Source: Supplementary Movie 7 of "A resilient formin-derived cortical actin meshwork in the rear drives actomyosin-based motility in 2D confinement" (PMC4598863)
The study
The authors examine how the cortical actin network is built in migrating Dictyostelium discoideum amoebae and what it does in cell movement. They focus on formin A (ForA), an actin-assembly protein, and compare cells lacking it with the wild type, both freely moving and compressed under agar.

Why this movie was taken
It is the freely moving (unconfined) condition. Growth-phase cells crawl at random on a glass surface in PB buffer, with no agar overlay. Left panel (WT): AX2 wild type. Right panel (forA-): cells in which the forA gene was disrupted. Imaging is phase contrast with a 10x objective; there is no fluorescent marker. Coloured lines with red numbers and circles are overlaid single-cell tracks, already drawn in full in the first frame; the colours only distinguish cells. Frames are 10 s apart; the printed clock (min:s) runs from 00:00 to 15:00. The caption gives the scale bar as 10 µm, but this is uncertain, as it looks short for the cell sizes seen.

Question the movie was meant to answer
Does loss of ForA affect random cell migration on an open surface, and if so, how?

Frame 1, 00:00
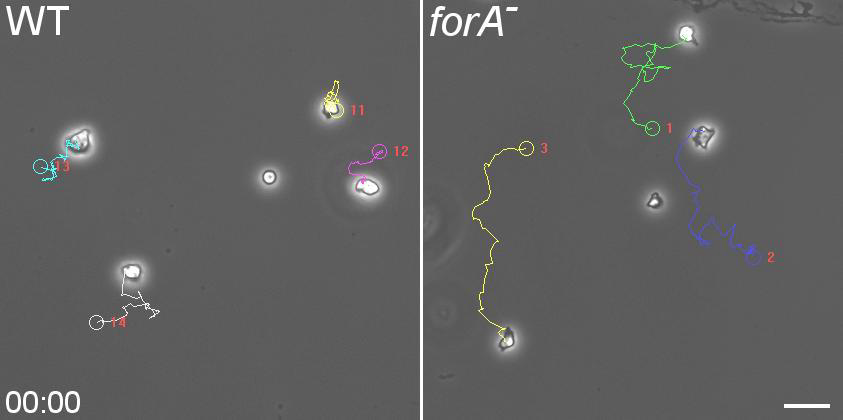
These Dictyostelium amoebae are growth-phase cells that crawl without a guiding gradient. From other work, such cells push out pseudopods or blebs at the front by branched actin assembly (Arp2/3) or local cortical detachment, while myosin II contracts the cortical actin at the sides and rear, and weak, short-lived adhesions to glass give traction. Formins such as ForA nucleate and elongate unbranched filaments, so ForA probably helps build the contractile cortex. The experiment asks whether an uncompressed cell needs that contribution to move.

Cells of both strains are well separated, so each probably migrates independently. Most are compact and phase-bright, as expected of thick, unflattened amoebae, and several have angular outlines that suggest small protrusions; none shows the long polarised shape of starved, aggregation-competent cells. One untracked wild-type cell is smooth and round, perhaps loosely attached. Losing ForA has therefore not abolished attachment or irregular cell shape.

The complete tracks already forecast the outcome: the forA- cells will travel, and their three paths extend farther than the four more compact wild-type paths. That hints that ForA is dispensable, or even limiting, for open-surface crawling, but so few cells cannot settle it, and the outlines alone cannot reveal cortical actin.

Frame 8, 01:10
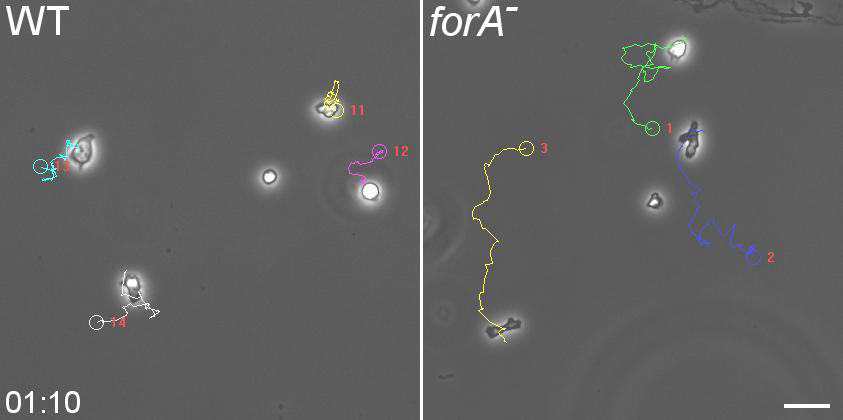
Losing ForA has not stopped these cells from building or redirecting protrusions. forA- cell 2 first draws into a compact, phase-bright body by 00:20, then within about 50 s spreads into a darker, thinner, branched shape with a side pseudopod. Cell 3 stretches from a compact form into a bar with dark lobes at both ends, probably competing pseudopods pulling in opposite directions, so its centre advances little. Actin polymerisation at the front, probably through Arp2/3, could drive such extensions without ForA; phase contrast cannot separate this from blebbing.

Wild-type cells use similar behaviour: cell 11 extends a short projection, cell 14 pushes a dark lobe ahead and shifts along its path, and cell 13 flattens. Cell 12 instead rounds into a smooth, bright sphere, which suggests weakened adhesion or a pause, or possibly entry into mitosis.

Net displacements are still short in both strains, so no speed difference is evident yet.

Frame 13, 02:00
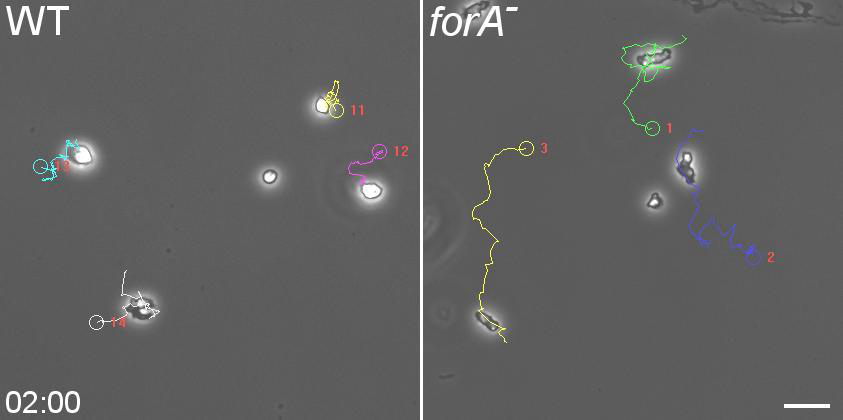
Losing ForA leaves these cells able to choose a front, retract what opposes it and haul the body forward. forA- cell 2 withdraws its side pseudopod by 01:30, then pushes a thin, dark lobe ahead while a thick, bright body trails, advancing along its track. Cell 3 resolves the tug-of-war noted earlier: the lobe away from its direction of travel retracts by 01:40 and the cell moves off at the opposite end. Cell 1 spreads from a compact body into a long, flat shape and shifts along its path. Rear retraction probably still uses myosin II acting on actin built without ForA.

Among wild-type cells, only cell 14 flattens and travels comparably: about as far as mutant 3, but only about two-thirds as far as mutants 1 and 2. Cells 11 and 13 pull in and thicken, with little displacement. Cell 12 turns from a sphere into a slightly angular oval without advancing, which makes a pause somewhat likelier than mitotic rounding. The mutants look more mobile here, but pausing wild-type cells could explain that.

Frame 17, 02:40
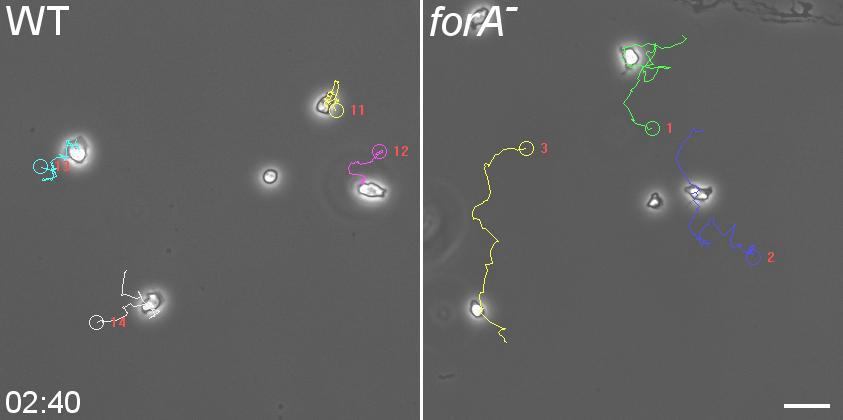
Cells lacking ForA finish a crawling step by pulling the spread body into a compact one, so retraction and cortical contraction still work without this formin. forA- cell 1 slides along its track while flat, then by 02:30 gathers abruptly into a thick, phase-bright body with one thin process still extended. Cell 3 likewise shortens from a bar to a compact form as it advances. Myosin II acting on the remaining cortical actin probably drives this shortening, though partial loss of adhesion could contribute.

forA- cell 2 keeps advancing, thickens, then at 02:40 lies across its former axis with lobes at both ends, suggesting that new protrusions are redirecting it.

Wild-type cell 12 elongates to a pointed end without a furrow, further favouring a pause over mitosis. Cell 14 thickens and shifts modestly; 11 and 13 reshape but barely move. The tracked mutants again travel farther. An untracked mutant at the edge of the field also spreads thin. The small refractile body between the mutant tracks has kept the same outline and place since the start, so it is probably a dead cell or debris and says nothing about how mobile living mutants are.

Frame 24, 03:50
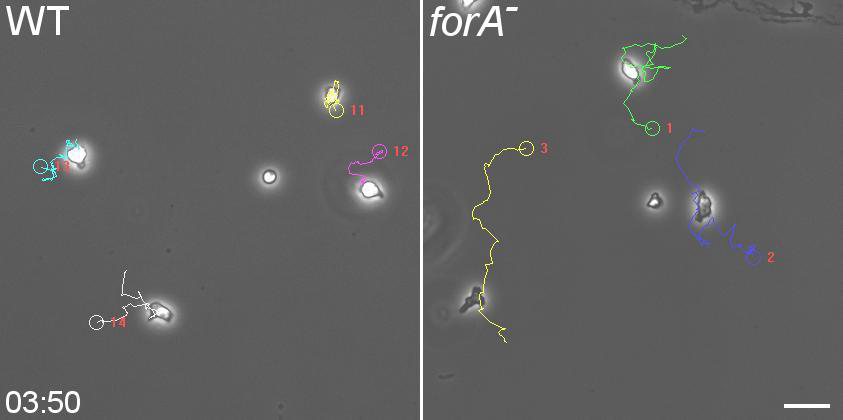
Cells lacking ForA can give up a protrusion and build a new front elsewhere, so the choice among competing pseudopods does not require this formin. forA- cell 2 extends a long side arm at 02:50, but the arm thins and is withdrawn by 03:20 as the body thickens. The cell then stretches along its track and puts out a dark lobe ahead at 03:50. Actin assembly probably stopped in the arm while contraction or membrane tension pulled it back. forA- cell 1 elongates by 03:20, then gathers at its leading end, completing another extend-and-contract step in about a minute and turning onto a new course. Cell 3 flattens and branches with only a small advance.

Wild-type cell 14 goes through a similar cycle, spreading thin until about 03:30, then thickening and shifting. Cell 11 also shifts, while 12 shortens and 13 reshapes nearly in place. The more mobile wild-type cells now move about as far as the mutants, weakening the earlier impression of a consistent mutant advantage.

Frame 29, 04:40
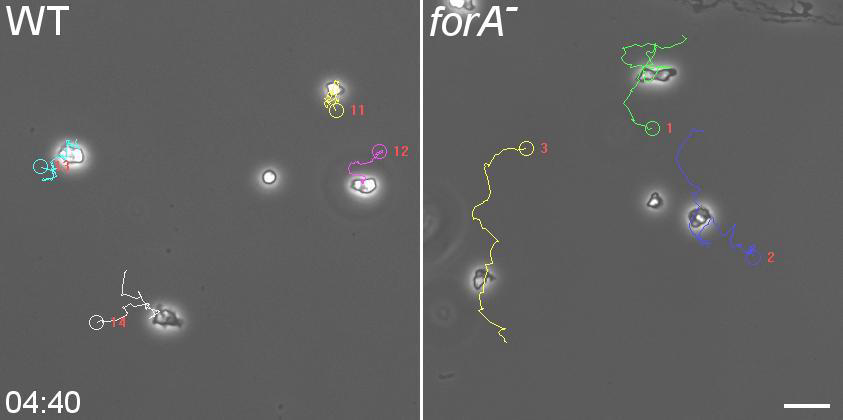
Cells lacking ForA can set up a new front away from their old one and move the body into it. forA- cell 1 begins thick and compact, puts out a small dark process at its side by 04:00, and spreads into several lobes by 04:20. One lobe then dominates, and the cell becomes a thin bar by 04:40, about a cell length back from its earlier course. Local actin assembly probably starts the lobe, and cortical contraction probably moves the body after it, though blebbing could contribute. Cell 3 withdraws its trailing branch within 10 s, then advances before starting a side lobe. Cell 2 tries several short projections at once, then gathers them into a compact body with only a small advance, as if none had won.

Wild-type cell 13 extends and withdraws a lobe with little net movement, and cell 14 spreads while creeping. Cell 12 flattens and shifts without a furrow, so its earlier rounding now looks like a pause. Mutants 1 and 3 again outpace all the tracked wild-type cells.

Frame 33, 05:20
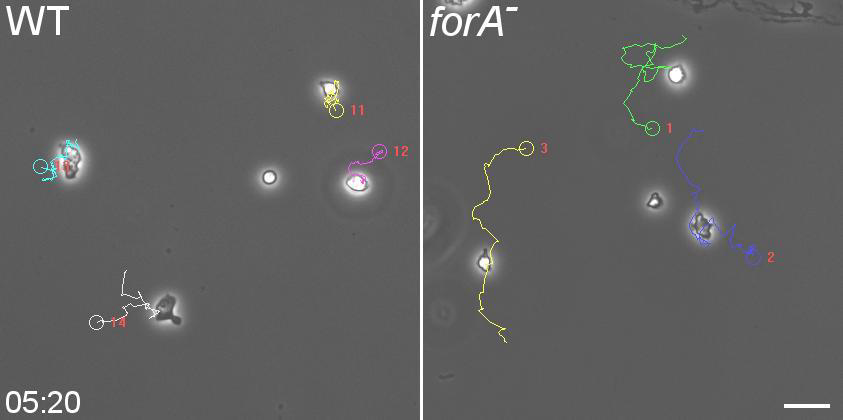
Cells lacking ForA can still draw themselves into a nearly spherical shape, so enough cortical tension for full rounding remains without this formin. forA- cell 1 thickens at the leading end of its thin bar by 04:50 while its rear is pulled in, loses its small processes by 05:10, and is a smooth, phase-bright ball by 05:20. Myosin II contracting the remaining cortical actin probably drives this, although loosened adhesion could also let the cell round. Wild-type cell 12 rounded similarly before crawling again, so this need not be a mutant defect.

forA- cell 3 withdraws its side lobe by 04:50, moves along its track and compacts with a slender process ahead. Cell 2 stretches, then flattens with a small advance.

Wild-type cell 14 spreads into a thin, many-lobed sheet by 05:00, then partly narrows with little displacement, probably because its lobes pull against one another. Cell 13 elongates almost in place, while 12 thickens and creeps. Mutants 1 and 3 again travel farthest.

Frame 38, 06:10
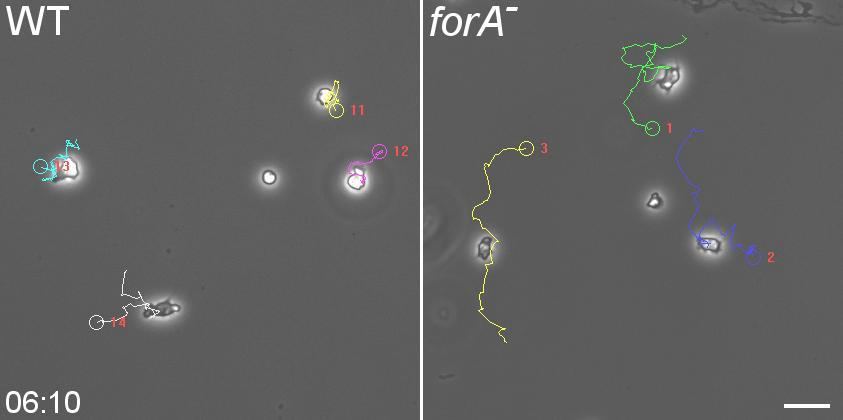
Cells lacking ForA can leave a rounded state and spread again within tens of seconds. forA- cell 1 becomes angular by 05:30, indents and puts out lobes by 05:50, and is a thinner, many-lobed sheet by 06:00. Its rounding was therefore a brief pause, with no furrow to suggest division. Renewed actin assembly at the edge and fresh adhesion to the glass probably spread the cell, though blebs could start some lobes. Since the lobes point in several directions, it has barely moved.

forA- cell 2 extends a dark side lobe until 05:40, withdraws it by 05:50, and moves the body on as a compact bar. It advances farthest here, about one cell length. Cell 3 retracts its slender process, then flattens as it creeps forward.

Wild-type cell 12 leaves its compact state differently: it puts out a single lobe from 05:50, and thick cytoplasm is already entering it by 06:00 while the main body is still round. Probably one patch of cortex has become the front. Cell 14 pulls its lobes into a bar with little displacement, cell 13 compacts and shifts, and 11 mainly reshapes. Mutants 2 and 3 still lead, but wild-type 13 now moves about as far as mutant 1.

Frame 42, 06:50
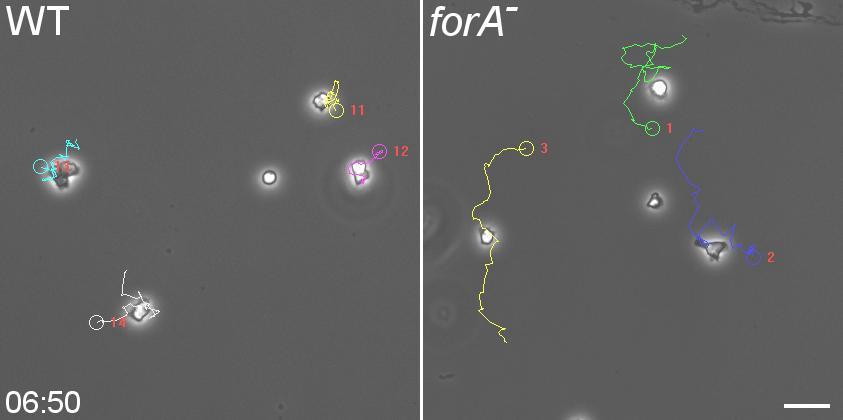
Wild-type cell 14 shows how a crawling amoeba reverses: one end takes over and the other is reeled in. Its bar narrows in the middle at 06:20, then the body gathers at the end nearer its earlier path, while the opposite tail shortens over 06:30-06:40, leaving a thick, compact cell. Myosin II contracting the tail cortex probably drives this. Its centre shifts farther than that of any tracked mutant here, so the mutant lead is not constant.

forA- cell 1 rounds again, from a lobed sheet to a smooth, bright body by 06:40, with a short shift along its track. Its respreading was short-lived, perhaps because no lobe held adhesion. Cell 3 also thickens as it advances modestly, while cell 2 spreads competing lobes with little movement.

Wild-type cell 12 pours itself into the lobe it started at 05:50. The new lobe widens and fills as the rear ball shrinks, the two are about equal around 06:30-06:40, and by 06:50 the rear is a small wedge. The waist between them is thus where cytoplasm passes from rear to front, not a cleavage furrow. Cell 13 flattens into dark lobes in place.

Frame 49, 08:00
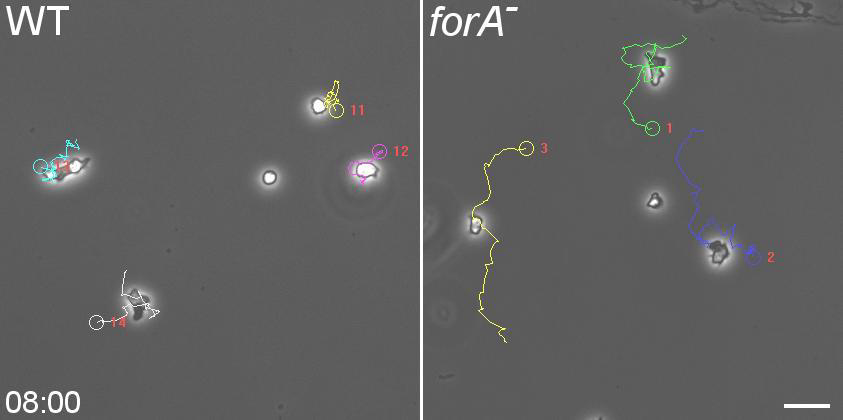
Cells lacking ForA can turn a rounded pause into directed crawling. forA- cell 1 becomes angular at 07:00, flattens into a thin sheet by 07:20, then narrows and stretches along its track. By 08:00 a dark lobe leads, a slender tail trails, and the cell has advanced about one cell length. Unlike its last respreading, one front wins, probably because actin assembly and adhesion persist there while the rear contracts.

forA- cell 3 spreads lobes at opposite ends by 07:20, withdraws the rear one by 07:40 and moves on, compact. Cell 2 hooks out a side arm, straightens into a bar and gathers again, with little net gain.

Among wild-type cells, 14 thins into a sheet with only a small shift, 11 rounds up, and 12's lobes merge into one oval, further evidence against division. Cell 13 stretches with thick ends and a thinner middle, probably competing ends; an early division cannot be excluded, but no daughters separate. Mutants 1 and 3 again travel farthest.

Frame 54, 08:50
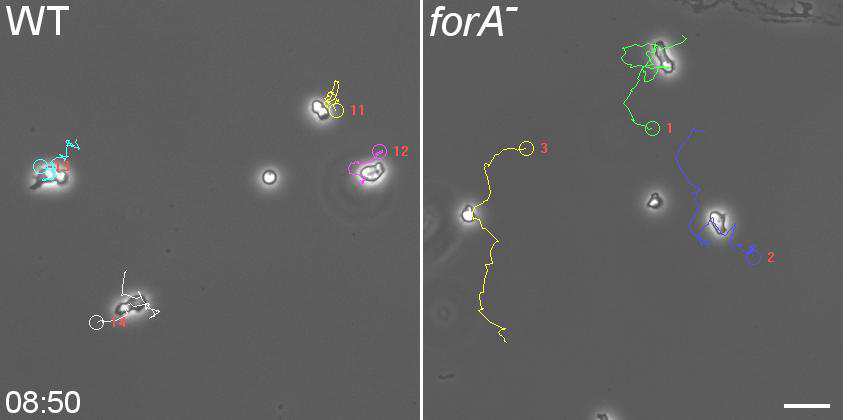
Cells lacking ForA can turn a flattened, many-lobed state into a directed step: forA- cell 2 chooses one axis and moves nearly two compact cell diameters in 50 s. It is a thin, dark sheet with a side lobe at 08:10, shifts forward while flat by 08:20, narrows from a lobed triangle at 08:30 to a bar at 08:40, then thickens into a compact body. Selective retraction of competing lobes, probably by myosin II, would give this narrowing. forA- cell 1 broadens again at 08:10 and narrows into a bar with only a small shift, so the single front noted earlier did not persist. Cell 3 rounds up and creeps.

Wild-type cell 13 withdraws its far end by 08:30 and extends a new dark lobe opposite; it remains one cell, so its stretched form reflected competing ends rather than division. Cell 11 ends its rounded pause with a side lobe at 08:40, cell 14 changes its axis nearly in place, and 12 flattens. Wild-type 13 shifts about as far as mutants 1 and 3.

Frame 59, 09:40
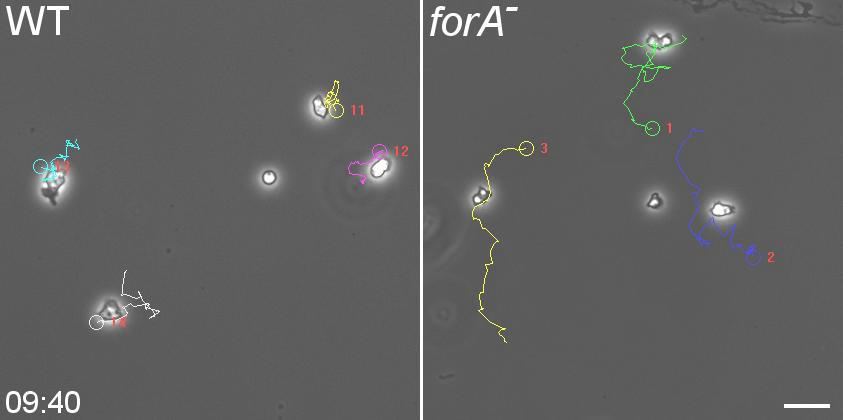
Cells lacking ForA can run a complete crawling step in under a minute: forA- cell 3 extends a front, fills it and draws in its rear. It elongates at 09:00 and pushes out a dark, thin lobe at 09:10. The lobe lengthens along its track at 09:20, phase-bright cell body enters it by 09:30, and the cell is shorter and compact by 09:40, over one and a half compact diameters on. The lobe probably grows by Arp2/3-driven actin assembly and widens as rear contraction pushes cytoplasm forward. A bleb is possible, but in Dictyostelium blebs expand abruptly whereas pseudopods grow steadily and more slowly [PMC7007555], and this lobe lengthens over at least 20 s. forA- cell 1 spreads several lobes until 09:20, then gathers along one side, advancing about one compact diameter. Cell 2 thickens and creeps.

Wild-type cell 14 pulls its bar together toward one end and shifts about as far as mutant 3. Cell 13 replaces its side lobe with another on a new axis, and 11 extends then withdraws a small lobe, both nearly in place; 12 thickens. Neither strain clearly leads here.

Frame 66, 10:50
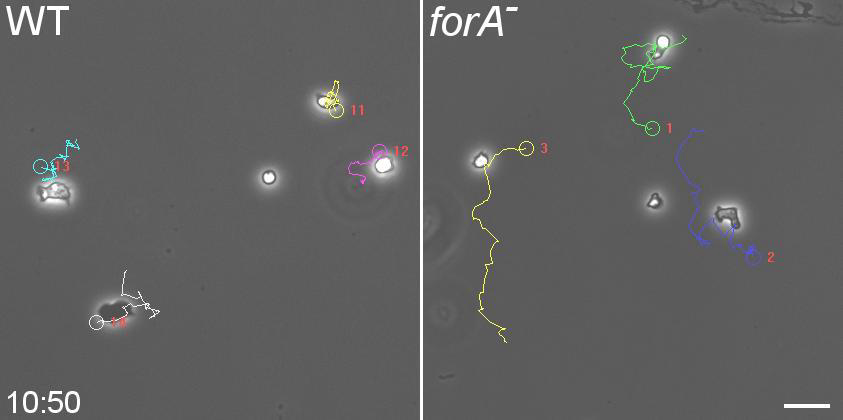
Cells lacking ForA can sustain one direction through repeated shape changes: forA- cell 3 keeps its course through a second step straight after the last. It spreads into dark lobes at 09:50, stretches along its track by 10:10, advances while still lobed until 10:30, then gathers into a compact body by 10:40, having gone about two and a half compact diameters by 10:50. New actin assembly probably renews the front on the same side while myosin II draws in the rear. The advance comes mainly from this cell: forA- cell 1 withdraws its lobes and rounds up by 10:40, but a new process on one side already holds some thick cytoplasm at 10:50. Cell 2 flattens, thickens and ends as a bent sheet, barely shifting.

Wild-type cell 14 spreads very thin almost in place, and cell 13 thickens by 10:20, then widens across its former axis. Cell 12 rounds again, without a furrow, so it probably pauses repeatedly. Cell 11 only reshapes. Persistence, more than the ability to protrude, separates mutant 3 from the others here.

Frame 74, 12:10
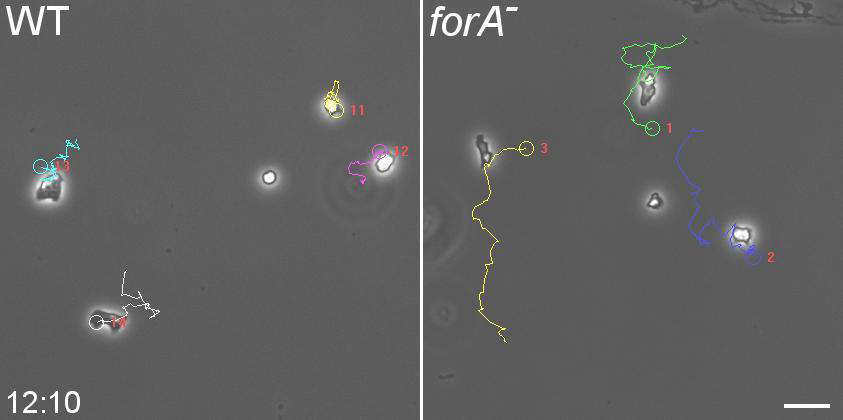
Cells lacking ForA can leave a rounded state by sending out a front first and pouring the cell body into it. forA- cell 1 is still mostly a bright ball at 11:00, but its dark process broadens into a thin lobe by 11:20. Thick cytoplasm fills the lobe by 11:40, the ball is almost gone, and a new dark front leads by 12:00, over two compact diameters on. The lobe's gradual growth fits actin assembly better than a single bleb, with cortical contraction probably driving the filling. Wild-type cell 12 left its compact state in the same way around 06:00-06:50, so this is not a mutant peculiarity.

forA- cell 2 withdraws its competing lobes, passes from a three-armed sheet to a compact body, and advances about one and a half diameters. Cell 3 spreads into lobes and ends as a bar with little net movement, so its persistent run has paused.

Wild-type cell 13 again stretches into two thick, bright ends joined by a flatter middle at 11:20-11:30, then collapses them into one dark body by 11:50 after swinging out a lobe. Competing ends explain this better than division, since no daughters form. Cell 14 narrows from a sheet to a bar and shifts modestly, 11 pulls in its lobe, and 12 becomes slightly angular in place. Mutants 1 and 2 travel farthest.

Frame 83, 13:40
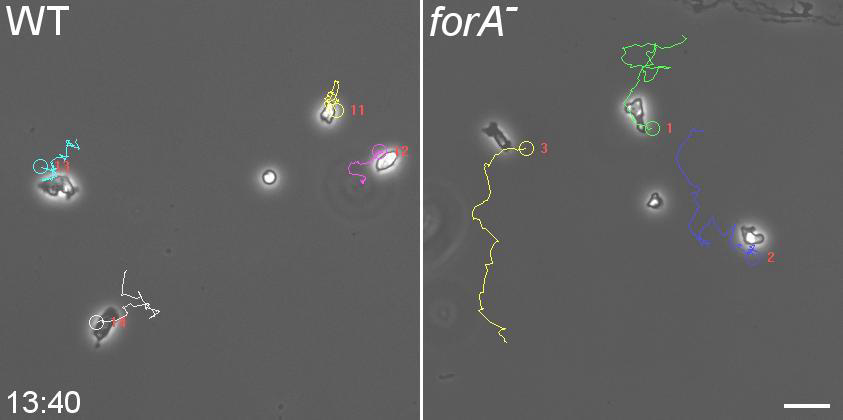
Cells lacking ForA can flatten completely and draw back in within about a minute, yet this cycle alone does not carry them anywhere. forA- cell 2 is compact at 12:20, puts out a slender process by 12:40 and is a thin, dark, many-armed sheet by 13:00. It narrows to a Y at 13:20, then regathers by 13:40 into a thick body with one hooked arm, barely shifted. Actin assembly probably pushes out several arms at once, and their pulls cancel until cortical contraction withdraws most of them.

forA- cell 1 fills its leading lobe and compacts by 12:40, drops a trailing process by 13:20, then sends a thin dark front along its track, over one and a half compact diameters on. Cell 3 rounds up completely: its bar shortens to a bright ball by 12:40, creeps forward as a ball until 13:10, then stretches again on a rotated axis into a thin bar with a forked end.

Wild-type cells 13 and 14 spread or swing lobes with little displacement; 11 lengthens and creeps, and 12 elongates in place. Only mutants 1 and 3 make clear headway.

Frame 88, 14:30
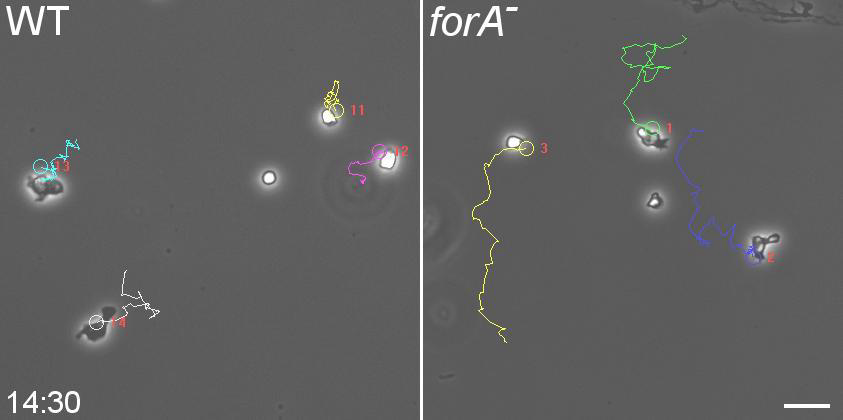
Cells lacking ForA can reel in a long rear end quickly and gather into a rounded body. forA- cell 3 is still a thin bar with a forked far end at 13:50. That end is largely withdrawn by 14:00, and the cell becomes a bright, compact ball by 14:20, near its leading end and about one compact cell length along. Myosin II contracting the remaining cortical actin probably drives this, with release of rear adhesions setting the abrupt start.

forA- cell 1 fills its front with thick cytoplasm by 14:00, draws in its rear, then pushes out a dark lobe at 14:20 that is ragged by 14:30, so new protrusion closely follows contraction. It travels farthest here. Cell 2 flattens from a compact body into a thin, many-armed shape again, with a small shift.

Wild-type cell 14 extends lobes at opposite ends and thins with little net movement. Cell 11 rounds up and 12 thickens, but 13 creeps about as far as mutants 2 and 3, so the mutant lead is not uniform.

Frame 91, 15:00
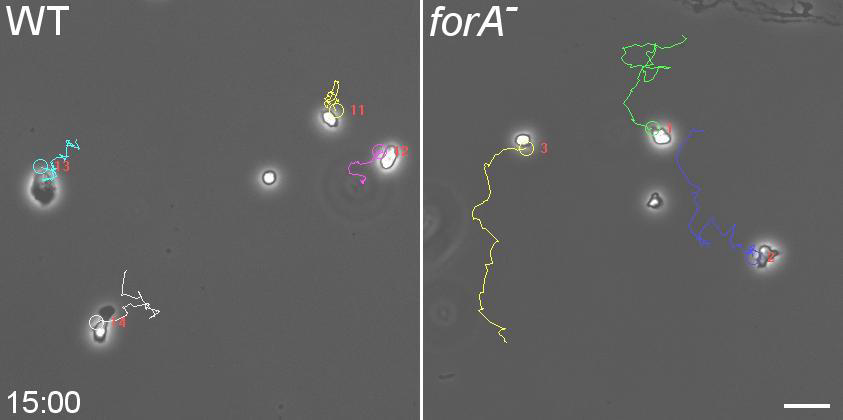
Cells lacking ForA still complete the crawling cycle as the recording ends. The thick body of forA- cell 1 moves into its ragged lobe by 14:40, then draws in the remaining dark point between 14:50 and 15:00, ending compact over half a cell length on. forA- cell 2 loses its long arm within 10 s, probably through cortical contraction, then pushes out new lobes with little gain. Cell 3 stays rounded but creeps about half a cell length.

Wild-type cell 14 withdraws its far end and thickens there while keeping its opposite lobe. Cell 13 merges its lobes into a smoother, still flat body; 11 and 12 only reshape.

Over 15 min the three tracked mutants end about 7, 9 and 15 compact diameters from their starts, against less than 1 to about 4 for the four tracked wild-type cells. ForA is therefore dispensable for protrusion, retraction and open-surface crawling. Faster mutant migration is suggested but unproven, given so few cells and long wild-type pauses. The untracked bodies inside each field never put out a protrusion in 15 min, so they are probably dead or dormant and do not bear on the comparison. Whether confinement makes ForA necessary is not tested here.

